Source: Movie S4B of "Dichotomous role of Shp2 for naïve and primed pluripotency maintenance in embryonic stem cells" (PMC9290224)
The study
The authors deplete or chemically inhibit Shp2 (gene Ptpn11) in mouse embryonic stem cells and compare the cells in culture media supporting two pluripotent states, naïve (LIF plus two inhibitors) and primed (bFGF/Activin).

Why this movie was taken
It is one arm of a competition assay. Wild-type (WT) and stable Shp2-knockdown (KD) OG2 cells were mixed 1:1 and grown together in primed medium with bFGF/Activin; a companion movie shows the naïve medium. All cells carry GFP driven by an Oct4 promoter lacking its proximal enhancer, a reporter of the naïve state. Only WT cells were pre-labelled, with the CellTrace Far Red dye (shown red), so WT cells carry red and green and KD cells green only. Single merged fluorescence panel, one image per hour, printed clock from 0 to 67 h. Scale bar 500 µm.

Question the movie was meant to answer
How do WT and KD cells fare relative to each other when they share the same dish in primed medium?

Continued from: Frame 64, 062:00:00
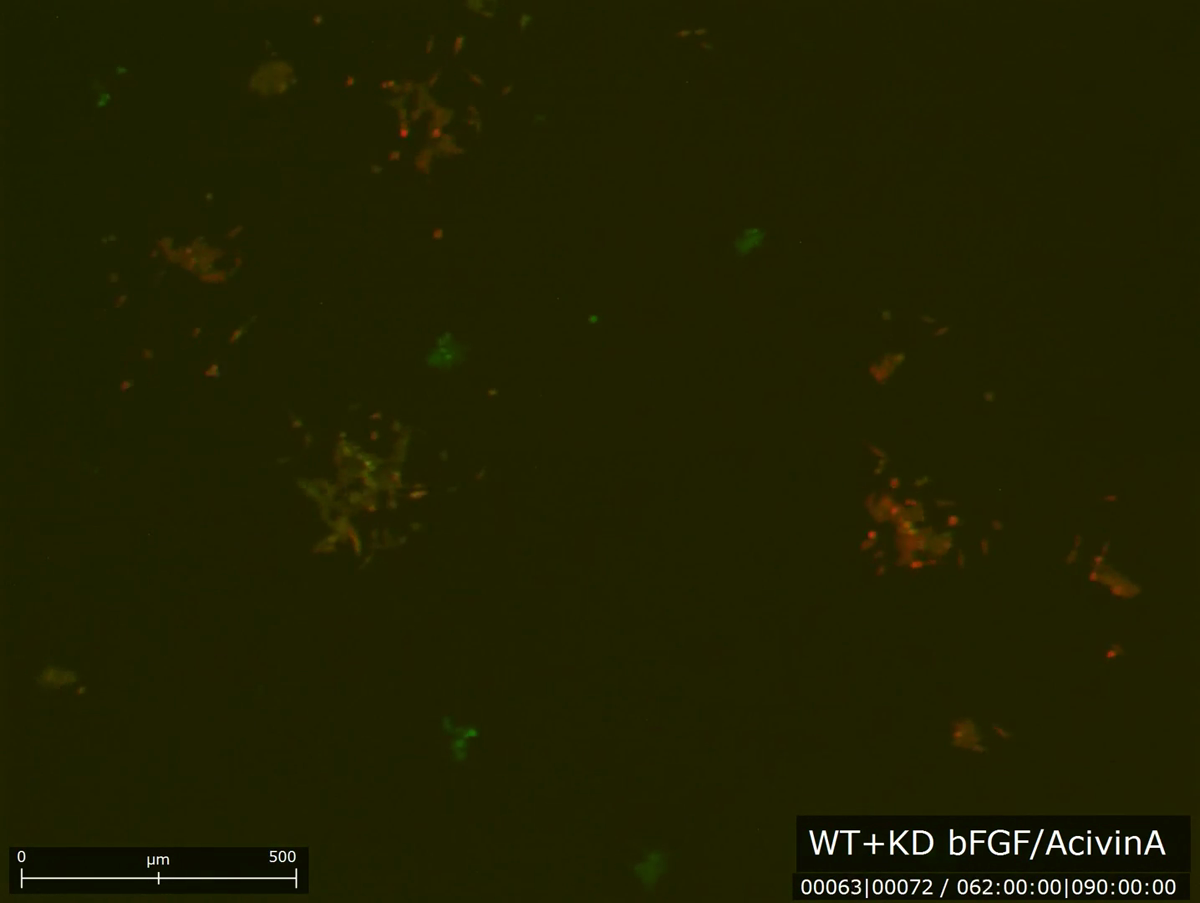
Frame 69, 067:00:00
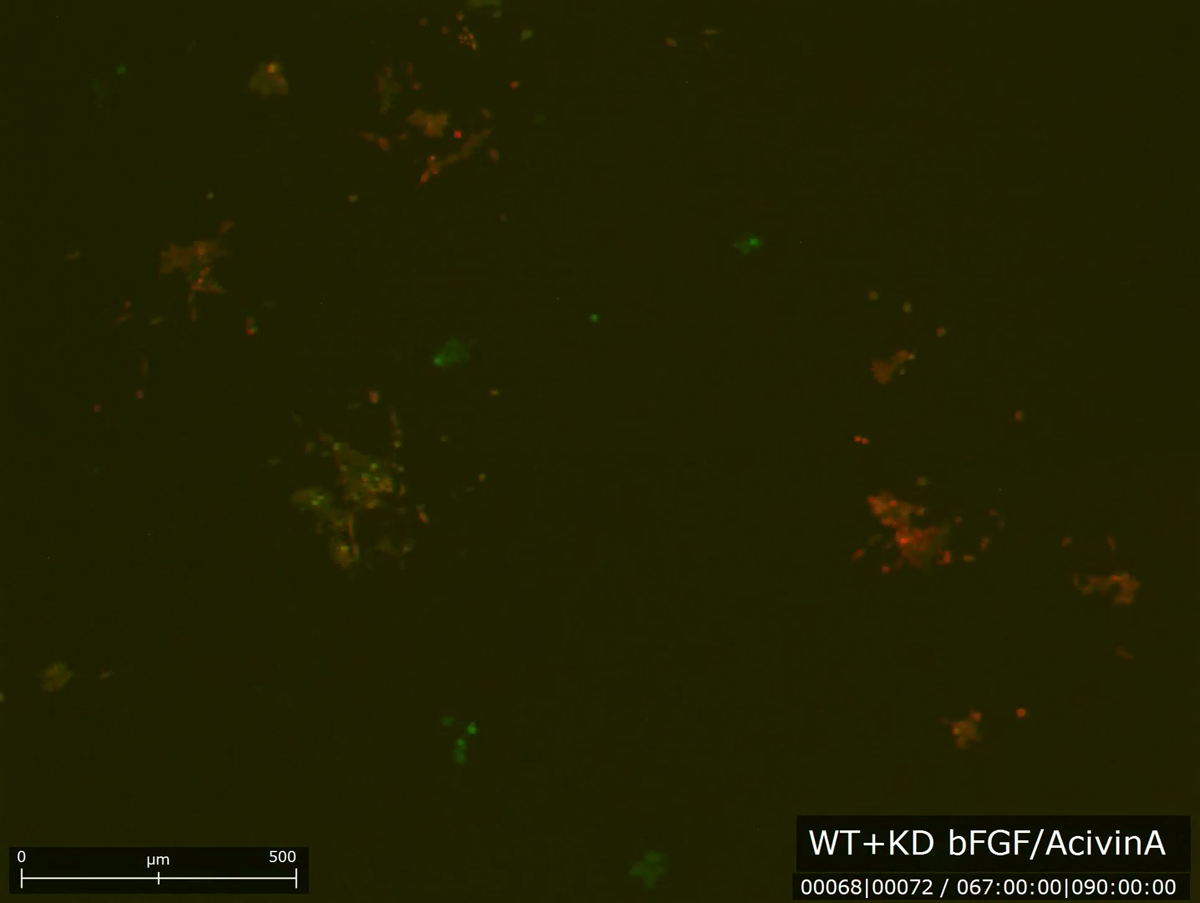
WT cells end the movie ahead by both persistence and dispersal, while the few remaining GFP-only, presumably KD, groups mostly hold or decline. The WT colony near the top splits into a compact cluster, a long strand and satellites. The large right-hand colony smooths as many rounded, dye-bright cells disappear from its edge, so several had probably rounded reversibly and rejoined the sheet. About 100 µm beyond it, a bright round cell appears at 66 h, close to where an elongated cell lay at 65 h, and is a touching pair by 67 h. That sequence fits mitosis, so scattered WT cells probably still divide. Below the rightmost colony, the migrant and its neighbour separate by 64 h; by 66 h only the elongated one remains, so one was lost.

The lower KD group resolves into two rounded bodies and a dimmer remnant, and the upper-left one loses most of its signal, supporting death over migration. The bottom KD colony becomes lobed without net growth.

Overall, KD cells appear disadvantaged through loss and poor expansion. In the companion movies of each genotype alone in this medium, KD cells also expand far less than WT, so slow growth is largely intrinsic, probably through weak ERK signalling. Nearly all KD colony sites stay occupied there, however, so an effect of sharing the dish on survival cannot be excluded.

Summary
Medium with bFGF and Activin pushes naïve mouse ES cells toward the primed state, with Shp2 expected to relay FGF signals to ERK. GFP reports distal-enhancer activity; CellTrace marks WT descendants. Small WT and presumed KD groups began similarly and mostly remodelled until about 9 h. By 18 h WT colonies were enlarging, probably by division with spreading, and GFP-only groups began vanishing. By 32 h the largest WT colony spanned about 100–115 µm, and the balance in several WT colonies was moving from GFP toward CellTrace, mainly because CellTrace signal climbed. From about 42 h WT colonies loosened, and by 50 h elongated cells surrounded some of them, probably by migration, although colonies also re-fused and some shed cells disappeared. Surviving KD groups grew slowly, several widening from about 30 to 50–60 µm by 50–54 h while staying mostly compact and GFP-bright. Several then broke up, shrank or dimmed by 67 h, probably through death or detachment. At 67 h most WT colonies were broad and many had satellites, with few KD groups left.

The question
WT cells fare better than KD cells in shared primed medium. The nine main WT colonies all persist, and their combined area rises roughly sevenfold by 67 h, although one at lower left shrinks from 37 h. About eleven groups that stay free of dye, presumably KD, fall to five or six; their combined area gains about a third by 54 h, then ends about a quarter below its start. The 0, 32, 50 and 67 h frames show this best; group losses fall mainly between 14 and 31 h and after 54 h. The answer is clear in direction but partial in cause. Companion movies of each genotype alone in this medium show about threefold KD and over twentyfold WT expansion, so the growth defect is largely intrinsic, and GFP-only colonies grow well in the naïve mix. Shp2-null mouse ES cells proliferate more slowly but survive similarly in other work (PMC2655646). Nearly all KD founder sites stay occupied in the KD-only movie, so the extra losses here could reflect competition, small group size or handling. One field, no cell counts and a few groups of uncertain genotype limit the answer.

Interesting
1. WT colonies scatter into elongated cells from about 42–50 h, while KD colonies hardly do, here and when grown alone. Primed conversion may loosen cadherin contacts and use Shp2-dependent motility. Scattering is clear; the mechanism is a guess. Track nuclei, stain E-cadherin and vimentin, and rescue KD cells with Shp2 or inhibit MEK in WT.

2. GFP declines unevenly. GFP per colony area roughly halves in the largest WT colonies by 50 h, although their total GFP rises, while KD colonies hold it. After 54 h GFP falls in both genotypes. Naïve exit may be delayed in KD cells, but WT thinning contributes. I am moderately confident. Measure GFP per cell alongside Nanog, Otx2, phospho-ERK and cleaved caspase-3.

3. Total CellTrace signal per WT colony rises several-fold to more than fifty-fold, largely tracking growth, although division should only share out the dye. It also rises in WT colonies of the naïve mix, while GFP-only colonies stay near zero. One common display gain would scale colonies alike, so a signal made by WT cells, such as an inherited label or autofluorescence, seems possible. The trend is clear; its cause is not. Use unscaled channels, undyed controls and a heritable WT nuclear label.

